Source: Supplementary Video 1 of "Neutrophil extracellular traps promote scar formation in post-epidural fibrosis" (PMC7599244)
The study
The authors examine neutrophil extracellular traps (NETs, extracellular fibres of DNA and granule enzymes released by neutrophils) in patient samples after spine surgery, in a mouse laminectomy model, and in cultures of mouse bone marrow neutrophils and macrophages.

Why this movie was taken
It is the live-imaging part of the culture work on macrophages and NETs. Macrophages, pre-stained with DDAO-SE (pseudo-red), shared a well with neutrophils. PMA was added to induce NETs; 4 h later Sytox Green, a DNA dye that does not enter live cells, was added to label extracellular DNA (pseudo-green). Where red and green signals overlap, the display is yellow. Neutrophils have no separate label. Single panel, Zeiss Cell Discoverer 7; no inhibitor is mentioned for this movie. Scale bar 5 µm. The printed clock runs from 16:47:13 to 16:47:43, about 30 s; this is close to the likely playback length, so it may not be the true imaging interval, which is not stated.

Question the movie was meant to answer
How do macrophages and NET material behave towards each other, and where is the green signal relative to the red cells over time?

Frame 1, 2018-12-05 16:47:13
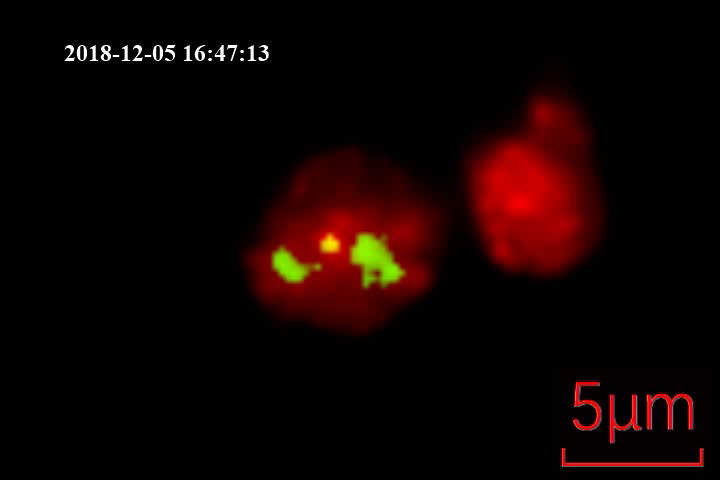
Two DDAO-SE-loaded macrophages sit side by side, and one already carries extracellular DNA, most likely NET fragments. PMA activates protein kinase C in neutrophils. In other work this drives an NADPH oxidase burst, elastase loosens histone bonds, chromatin swells, and the cell ruptures to release it [PMC10418979]. Macrophages can take up such debris by phagocytosis or macropinocytosis and degrade it in lysosomes [PMC10002918]; NETs can also activate or injure them. The experiment asks which way this encounter goes.

Here, Sytox marks two ragged clumps, the larger about 2 µm long, and a smaller spot, all within one macrophage's outline. All three lie over DDAO-SE. The small spot shows the strongest overlap only because it coincides with a compact, DDAO-dense focus about twice as bright as the cytoplasm around the clumps. Overlap strength therefore reports how much DDAO-SE lies in line with the DNA, and does not separate DNA inside cytoplasm from DNA stuck above or below it. Because Sytox is excluded by intact membranes, DNA swallowed before the dye was added should stay dark, so these pieces were probably labelled outside and then bound or taken up. Sytox leaking into a dying macrophage would more likely fill one rounded nucleus, though a fragmented nucleus remains possible. The neighbour, with a small lobe at one end, shows no Sytox, consistent with an intact membrane and no detectable attached NET.

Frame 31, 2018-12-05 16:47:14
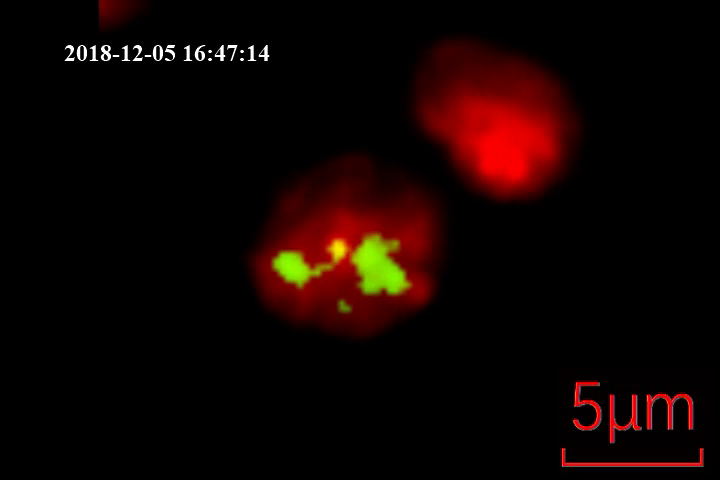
The unlabelled-by-Sytox neighbour is crawling, so it is a live, polarised macrophage, and the small lobe noted earlier now reads as its leading protrusion. That lobe broadens into a wide, faint front, then swings round, and the cell as a whole shifts nearly 3 µm past the DNA-bearing cell while its dense body trails by about 2 µm. DDAO-SE concentrates toward the rear, as expected if actin polymerisation pushes out a thin front while myosin contraction draws in the thicker, organelle-rich body. Macrophages do not cover 3 µm in a second, so the clock is almost certainly playback time. With no Sytox on it, this movement cannot be called chemotaxis toward NETs. A third labelled cell just enters the edge of view.

The DNA-bearing macrophage stays almost in place, but its Sytox-positive area grows by about a third, in both clumps, with nothing arriving from outside. A fine strand intermittently joins the left clump to the overlapping spot, and a faint speck appears below and lasts to the end of the interval. A strand suits fibrous NET material, but its flicker puts it near the detection limit, so dye brightening past the display threshold could make both the strand and the growth. Neither new uptake nor digestion is shown.

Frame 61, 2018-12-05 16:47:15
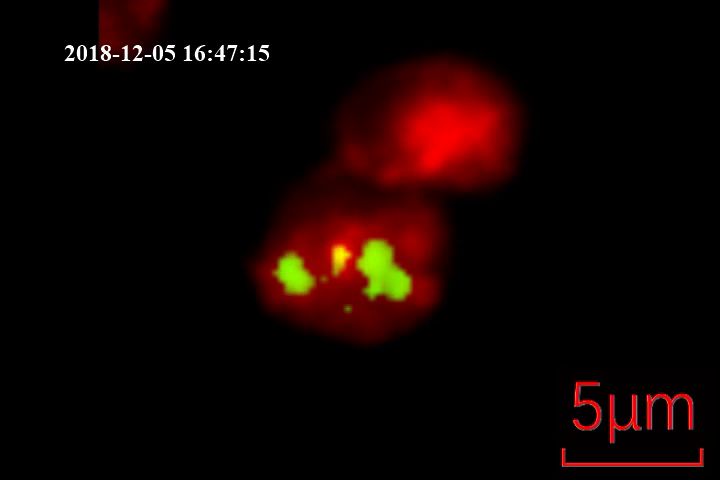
The crawling macrophage has turned toward the DNA-bearing one and reached its margin. It first pushes a short lobe into the gap, then a thin, DDAO-SE-poor sheet bridges it, and the thicker body follows by roughly 2 µm. This order fits actin-driven protrusion, probably followed by adhesion and rearward contraction. The meeting is on the side away from the Sytox-positive clumps, and no DNA crosses to the newcomer, so it may be NET-directed migration or simply a chance encounter. In a flat view, the sheet could also lie over its neighbour without adhering.

The DNA-bearing macrophage barely shifts and keeps both main clumps, suggesting that they are firmly bound or internalised. The strand to the overlapping spot thins to a speck, but given its earlier flicker this is not evidence of digestion. The lower speck also vanishes and returns, so it too sits near the detection limit. The third labelled cell moves a little further into view.

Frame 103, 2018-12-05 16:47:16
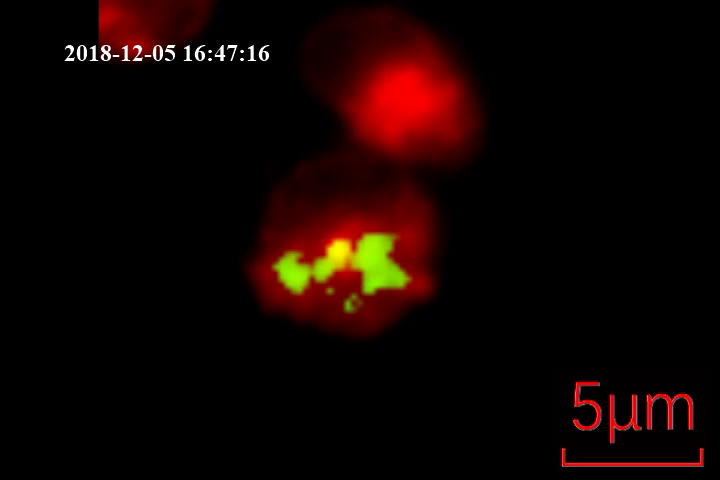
The crawling macrophage repolarises and starts to pull away from the DNA-bearing one, without visibly acquiring Sytox signal. Its DDAO-SE-poor front toward the neighbour shrinks while a new one rises on the opposite side, first as a narrow peak and then as a broad sheet. The brighter body shifts nearly 2 µm, mostly along the neighbour's margin, and ends compact at the rear with only a narrow, possibly overlapping contact left. Actin assembly has probably switched sides, with myosin contraction gathering the rear. This weakens the NET-directed reading of the approach and fits exploratory crawling or contact repulsion, though one encounter cannot decide.

In the DNA-bearing macrophage, Sytox signal again fills the gap between the left clump and the overlap spot, now as a thicker piece, and the spot itself enlarges. Pre-existing NET material may be gathering or coming into focus, or taking up more dye; no new fragment arrives from outside, so uptake is not shown. The third labelled cell moves further into view, without Sytox.

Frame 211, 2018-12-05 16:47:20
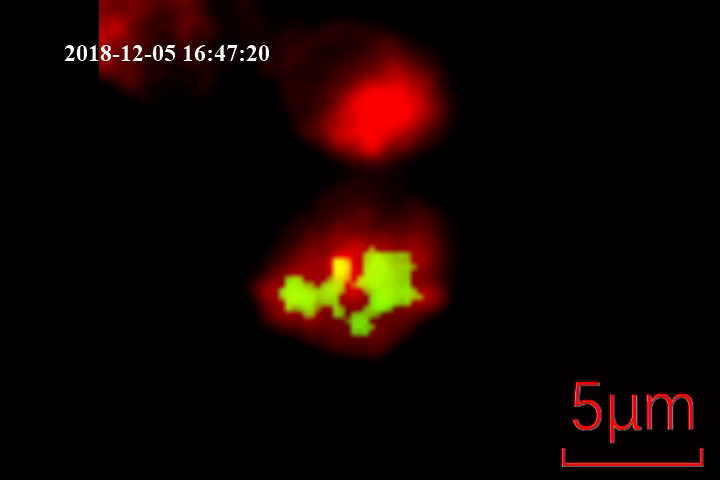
The extracellular-type DNA is now moving with the macrophage that carries it. The cell draws in its dim margin facing the neighbour and shifts just under 1 µm away, and the Sytox-positive pieces travel with it, as expected if they are firmly bound or internalised. They also fill in, their area rising by about a third: the lower speck becomes solid and joins the larger clump, leaving an arc around a DNA-free centre. No fragment arrives from outside, so more dye binding, loosening chromatin or a focus change is likelier than new capture, and small intensity gains could join pieces at the display threshold. This gradual filling means a permeable nucleus, the macrophage's own or an engulfed neutrophil's, has to be considered. The overlap spot swells, then shrinks as the DNA-free centre opens next to it, while the DDAO-dense focus beneath it stays bright, so overlap is a poor gauge of internalisation.

The crawling macrophage first settles back against its neighbour, so its departure was not immediate; only late does a gap open. It takes no Sytox signal with it, and its faint front now extends toward the third cell, which is also spreading toward it.

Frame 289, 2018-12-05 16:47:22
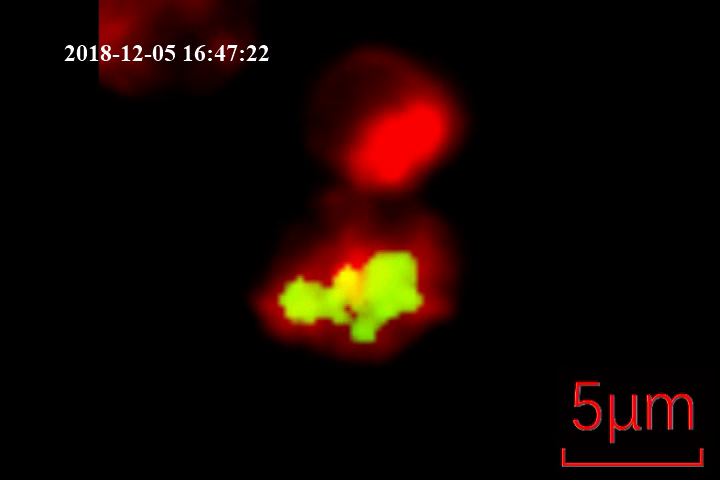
The crawling macrophage gives up its move toward the third cell and returns to the DNA-bearing one. It first draws in the dim front facing the third cell, then its DDAO-SE-rich body elongates and shifts about 1.3 µm back, fastest late in the interval. Meanwhile the DNA-bearing macrophage raises a faint lobe into the gap, so both cells contribute to renewed close apposition. Repeated return weakens lasting contact repulsion and fits adhesion or local exploration; no Sytox signal passes between them, so NET-seeking is still unproven.

Within the DNA-bearing macrophage, the DNA-free centre shrinks from about 1 µm to pinholes, and the overlap spot broadens to join the larger clump. The Sytox-positive area grows by about a fifth and brightens, with nothing arriving from outside, so existing DNA is probably loosening, binding more dye or shifting in focus rather than compacting. A nearly continuous mass about 5 µm across makes a permeable nucleus more plausible, though gathered NET material remains possible. Greater overlap shows that DNA and DDAO-SE coincide in projection, not that uptake has occurred.

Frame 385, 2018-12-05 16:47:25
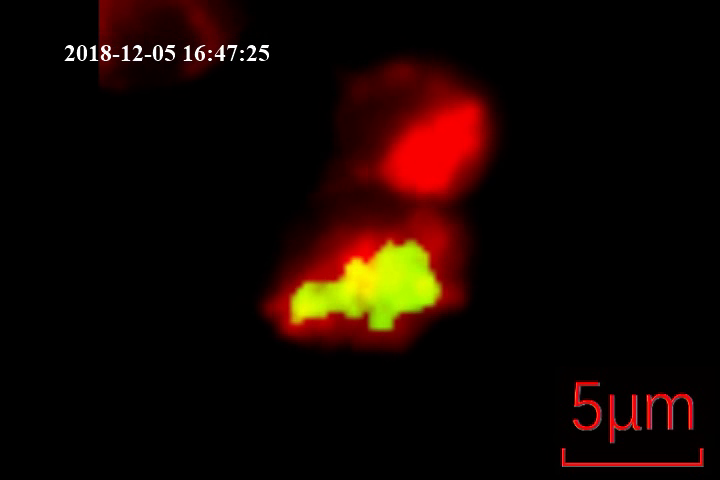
The two macrophages stay engaged while their contact slides sideways. The crawling cell's DDAO-SE-rich body travels a little over 1 µm along its neighbour's margin, and late on it sends a faint projection back into the gap. The DNA-bearing macrophage loses its earlier lobe there and builds a brighter one beneath the newcomer's new position, probably by local actin assembly, though adhesive pulling could also do this. It then shifts about 0.5 µm the same way, mostly at the end. The third cell's near edge draws back, so this is not whole-field drift.

The Sytox-positive DNA moves with its carrier, again fitting firm attachment or internalisation. Its last pinholes close early, and the left clump later changes from round to a smaller wedge with more DDAO-SE overlap. The whole mass stays a little over 5 µm long and its area hardly changes, so local folding or dye changes suffice. Renewed protrusion makes the carrier's own dead, leaky nucleus less likely, leaving bound NET material or an engulfed neutrophil nucleus. Neither DNA transfer nor digestion is visible.

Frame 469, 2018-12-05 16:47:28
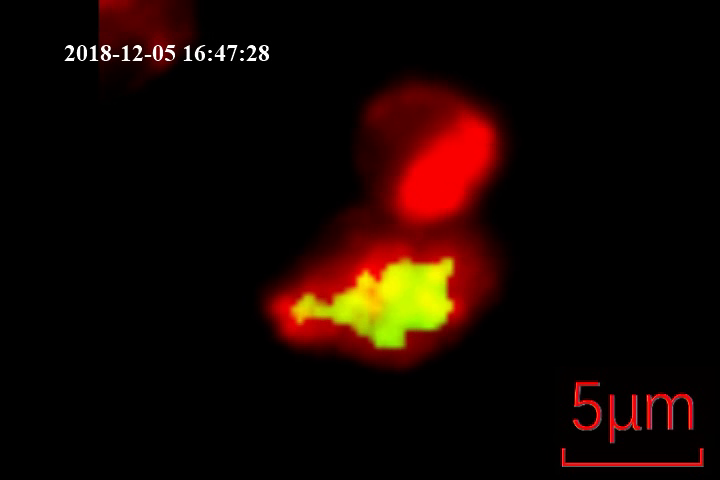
The DNA-bearing macrophage turns its lobe beneath the neighbour into a broad front. From mid-interval it spreads a dim, DDAO-SE-poor margin roughly 1 µm beyond its old edge, while its opposite corner stays narrow and brightly loaded. Actin assembly is probably driving this front, with the far corner still anchored.

The Sytox-positive DNA deforms with its carrier. Its large clump shifts about 0.6 µm and sends a short spur toward the spreading side, while the other end stays near the anchored corner and thins to a neck. The whole mass lengthens from about 5.5 to 6 µm, which fits stretching of sticky, fibrous NET material or loosened chromatin, although dye near the display threshold could narrow the neck and shift the ends. The area does not fall, so digestion is not shown.

The crawling macrophage withdraws its faint side sheet, rounds up, then presses its body late against the carrier, still without detectable Sytox. The third cell retreats further, so the pair stays together without it.

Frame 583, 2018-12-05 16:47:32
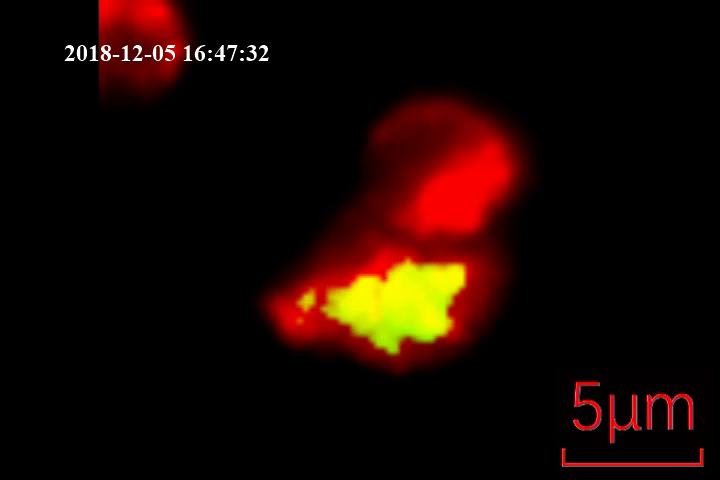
The two macrophages settle into a broader, flatter contact. The crawling cell makes small back-and-forth shifts, ends less than 1 µm from its start, and its DDAO-SE-rich face flattens along the carrier, probably through adhesion and cortical tension. A dim seam still separates them, so there is no sign of fusion, and no Sytox signal crosses. The carrier's outline and anchored corner barely change.

In the carrier, the main DNA mass holds its size while overlap with DDAO-SE rises, mostly in the first third of the interval, then levels off. The Sytox signal does not fade; it brightens slightly, so the added overlap comes from stronger DDAO-SE in line with the DNA. Cytoplasm may be thickening around or over the DNA, as expected during engulfment, but a focus shift could do the same. The neck to the outer piece breaks, rejoins and breaks again, as expected near the detection limit. The outer piece ends smaller, but digestion is not established.

The third cell briefly points a thin projection toward the pair, withdraws it, then becomes rounder and brighter, consistent with contraction gathering its cytoplasm.

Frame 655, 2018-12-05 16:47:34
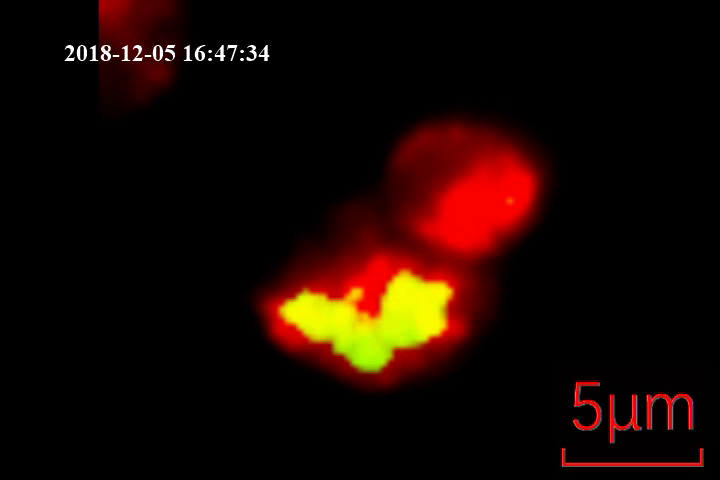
The carrier macrophage's DNA opens into connected lobes early in the interval, then largely holds that shape. The outer piece rejoins the main mass, so its earlier shrinkage was not digestion. A cleft then opens from the side facing the neighbour, and DDAO-SE-rich cytoplasm occupies it. Cytoskeletal forces may be folding sticky chromatin around thicker cytoplasm, though a Sytox loss or focus change could also expose the cleft. The DNA still spans about 6 µm. With the earlier arc, this lobed form keeps an engulfed neutrophil nucleus plausible (mouse neutrophil nuclei are often ring-shaped), but folded NET material fits too. The lobe nearest the carrier's edge overlaps least, probably because cytoplasm is thin there.

The neighbour rounds up and slides about 1 µm, moving sideways mainly late, and its contact narrows without separating. A pinpoint overlap signal appears in it only at the end, away from the contact, too brief and small to show DNA transfer. The third cell dims, perhaps by flattening or leaving focus.

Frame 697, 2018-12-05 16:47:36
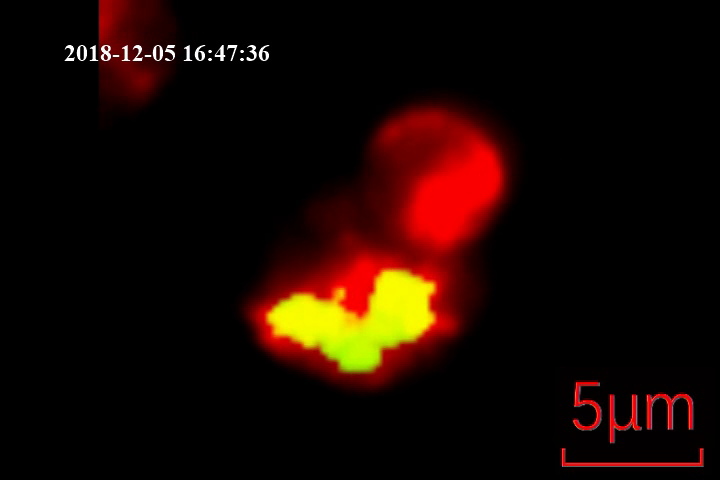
The neighbouring macrophage reverses along the DNA-bearing cell without letting go. It first edges slightly further off while the DDAO-SE-rich lobe along the contact is drawn into the body, which narrows to an oval; from mid-interval the body slides about 1.2 µm back along the contact and ends no further from the carrier's DNA than it began. Cortical contraction is probably gathering cytoplasm while adhesions slip, and a dim, narrow contact remains. Its pinpoint Sytox signal vanishes at once, then reappears briefly just before the end, larger and brighter (about 0.6 µm) and at nearly the same place within the moving cell. A repeat in the same spot makes random noise less likely and suggests a small DNA speck in or on this cell near the detection limit. It lies away from the contact, and nothing is seen crossing from the carrier.

The carrier shifts only about 0.5 µm, nearly all at the end. Because the third cell's edge shifts slightly the same way, some of that late step may be field drift. The carrier's DNA keeps its cleft, its lobes and its 6 µm span; only a speck beside the cleft flickers. This brief stability fits a coherent mass, either folded NET chromatin or an engulfed nucleus, without deciding between them, and shows no digestion.

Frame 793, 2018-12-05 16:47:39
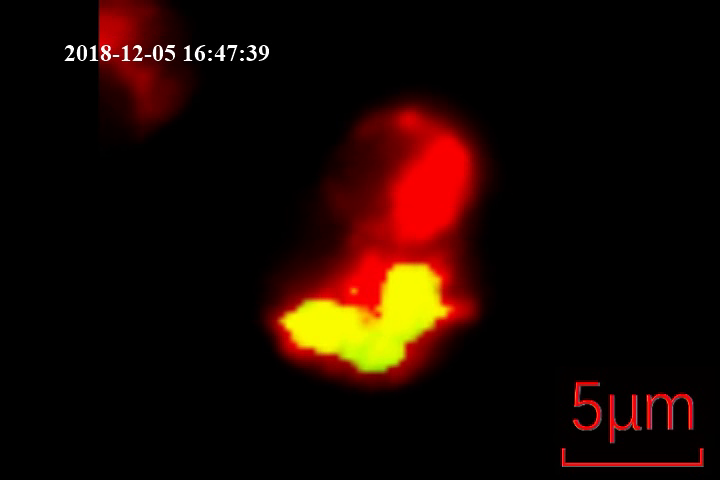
The neighbouring macrophage keeps sliding and closes up on the DNA-bearing one. Its body moves a further 1 µm in the same direction as before in the first half, then pushes a DDAO-SE-rich lobe toward the contact and draws it in again, leaving a smooth oval. From mid-interval the dim seam between the cells fills with DDAO-SE, so their dense cytoplasm now meets or overlaps in projection; this suggests a tighter contact but does not show fusion. No Sytox signal crosses.

Early on, a very thin, DDAO-SE-poor sheet, probably the carrier's, fans out beside the neighbour and soon shrinks, consistent with a brief actin-driven ruffle. The carrier first holds or edges back, then shifts about 0.5 µm the opposite way along the contact. The third cell's edge advances similarly, so drift may contribute. At one corner the carrier extends a narrow projection, probably actin-driven. The nearby DNA lobe first narrows, then widens toward the projection's base, suggesting that the chromatin is pulled by, or lodged in, moving cytoplasm.

The DNA keeps its cleft and roughly 6 µm span, while overlap rises, including in the lobe nearest the carrier's edge. Sytox holds its strength, so the change is in DDAO-SE: cytoplasm may be thickening around the DNA, or focus may have shifted. Neither engulfment nor digestion is established.

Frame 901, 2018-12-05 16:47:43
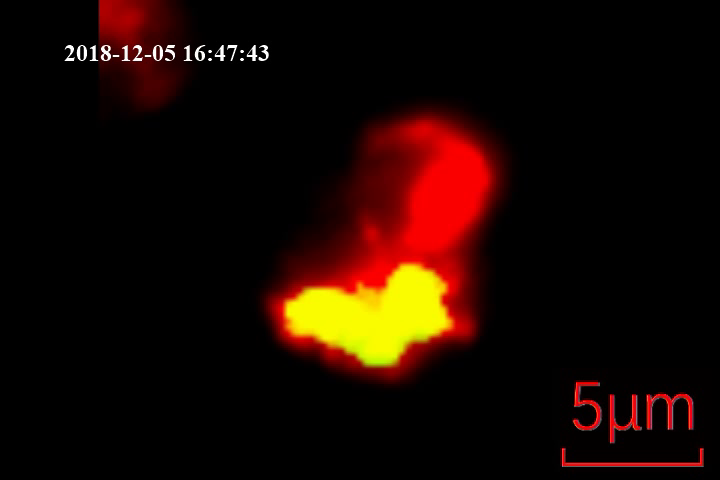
The carrier macrophage's DNA partly closes its cleft, while nearly all of it now coincides with strong DDAO-SE. The DDAO-SE-rich wedge between the lobes shrinks, and weak Sytox signal fills its base from mid-interval, as the lobe nearer the anchored corner shifts about 0.4 µm toward the neighbour. Cytoskeletal forces may be folding the chromatin inward, though signal crossing the display threshold could also fill the gap. The cleft was therefore not a fixed feature of the mass.

The DNA still spans about 6 µm, leaving only a thin low-overlap rim on its outer side. Sytox grows slightly stronger and wider, so the rise in overlap again comes from DDAO-SE, which is now near the top of the display range over most of the DNA. This is compatible with cytoplasm enclosing the DNA, but focus, or cytoplasm lying above or below it, would look the same.

The neighbour slides about 0.6 µm along the contact, briefly broadening late before drawing back, without detaching or showing Sytox. The third cell retreats and dims, then edges partly back at the end. By the end, one macrophage has kept its DNA throughout; close association is clear, but uptake and digestion remain unproven.

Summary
PMA drives neutrophils to release chromatin as NETs, which macrophages can bind, engulf and degrade, or be injured by. At 16:47:13 one DDAO-SE-loaded macrophage already carries separate Sytox-positive DNA pieces. A neighbour without Sytox crawls over by 16:47:15, starts to leave at 16:47:16, returns by 16:47:22, then slides to and fro along the contact to the end. It shows only one tiny Sytox speck, twice and briefly (16:47:34 and just before 16:47:36), at the same place in the cell. Its repeated protrusion and rounding suggest actin-driven exploration with partial adhesion.

Within the carrier, the DNA pieces enlarge and join from 16:47:13 to 16:47:25 with no fragment arriving from outside. The carrier moves with its DNA and spreads a new front by 16:47:28. The mass opens into lobes around a cleft by 16:47:34, which partly closes by 16:47:43, spanning about 6 µm. Strong overlap rises from one small spot to nearly the whole mass. Probably the DNA is bound or internalised and deformed by the cell, but the clock is unlikely to give true rates.

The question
The movie answers partly. Sytox-positive DNA lies within one macrophage's outline from the first frame, travels with it, and increasingly coincides with strong DDAO-SE (16:47:13, 16:47:25, 16:47:34, 16:47:43). That shows persistent close association and is compatible with engulfment. It does not prove it: there is no depth view and capture is never seen. All the DNA overlies DDAO-SE from the start, and Sytox strengthens rather than fades, so the rise in overlap comes from brighter DDAO-SE over the DNA, which ingestion, thicker cytoplasm or a focus change could each produce. NET identity is also unproven, since Sytox would label an engulfed neutrophil nucleus or the macrophage's own leaky one. The neighbour's approaches and retreats show no clear attraction to DNA, no DNA transfer is seen, and digestion is not shown.

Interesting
1. The carrier's Sytox-positive area grows about 3.5-fold, from 4 to 14 µm², without outside supply. The cell's own membrane may be leaking, swallowed chromatin may be loosening and binding dye, or brightening dye may be crossing a display threshold. DDAO-SE binds proteins covalently, so its retention does not prove viability. Low confidence in any one; test with a live nuclear label in macrophages, differently labelled neutrophils, citrullinated histone H3 staining and z-stacks. The paired cells span only about 6–7 µm by the printed bar, small for cultured macrophages, so the scale and cell identity also deserve checking.

2. Displayed DDAO-SE in the two paired macrophages rises by about 60% in total while their combined footprint stays near 60 µm². Sideways contraction alone cannot explain this, and the third cell, partly out of view, shows no steady rise, which argues against a simple display-gain change. Focus or thickness change is likelier, so rising overlap need not mean uptake. Moderate confidence; test with raw intensities, a volume marker, DNase to remove surface DNA (used in other work to digest NETs that were not engulfed [PMC7977263]), and cytochalasin D to block engulfment.

3. The neighbour returns repeatedly to the carrier and stays beside it, and its recurring speck may be a little DNA of its own. Adhesion, signals from the carrier or NETs, or chance could explain its return. Low confidence from one pair; test by tracking many cells beside DNA-bearing and DNA-free partners, with and without DNase, at a known imaging interval.

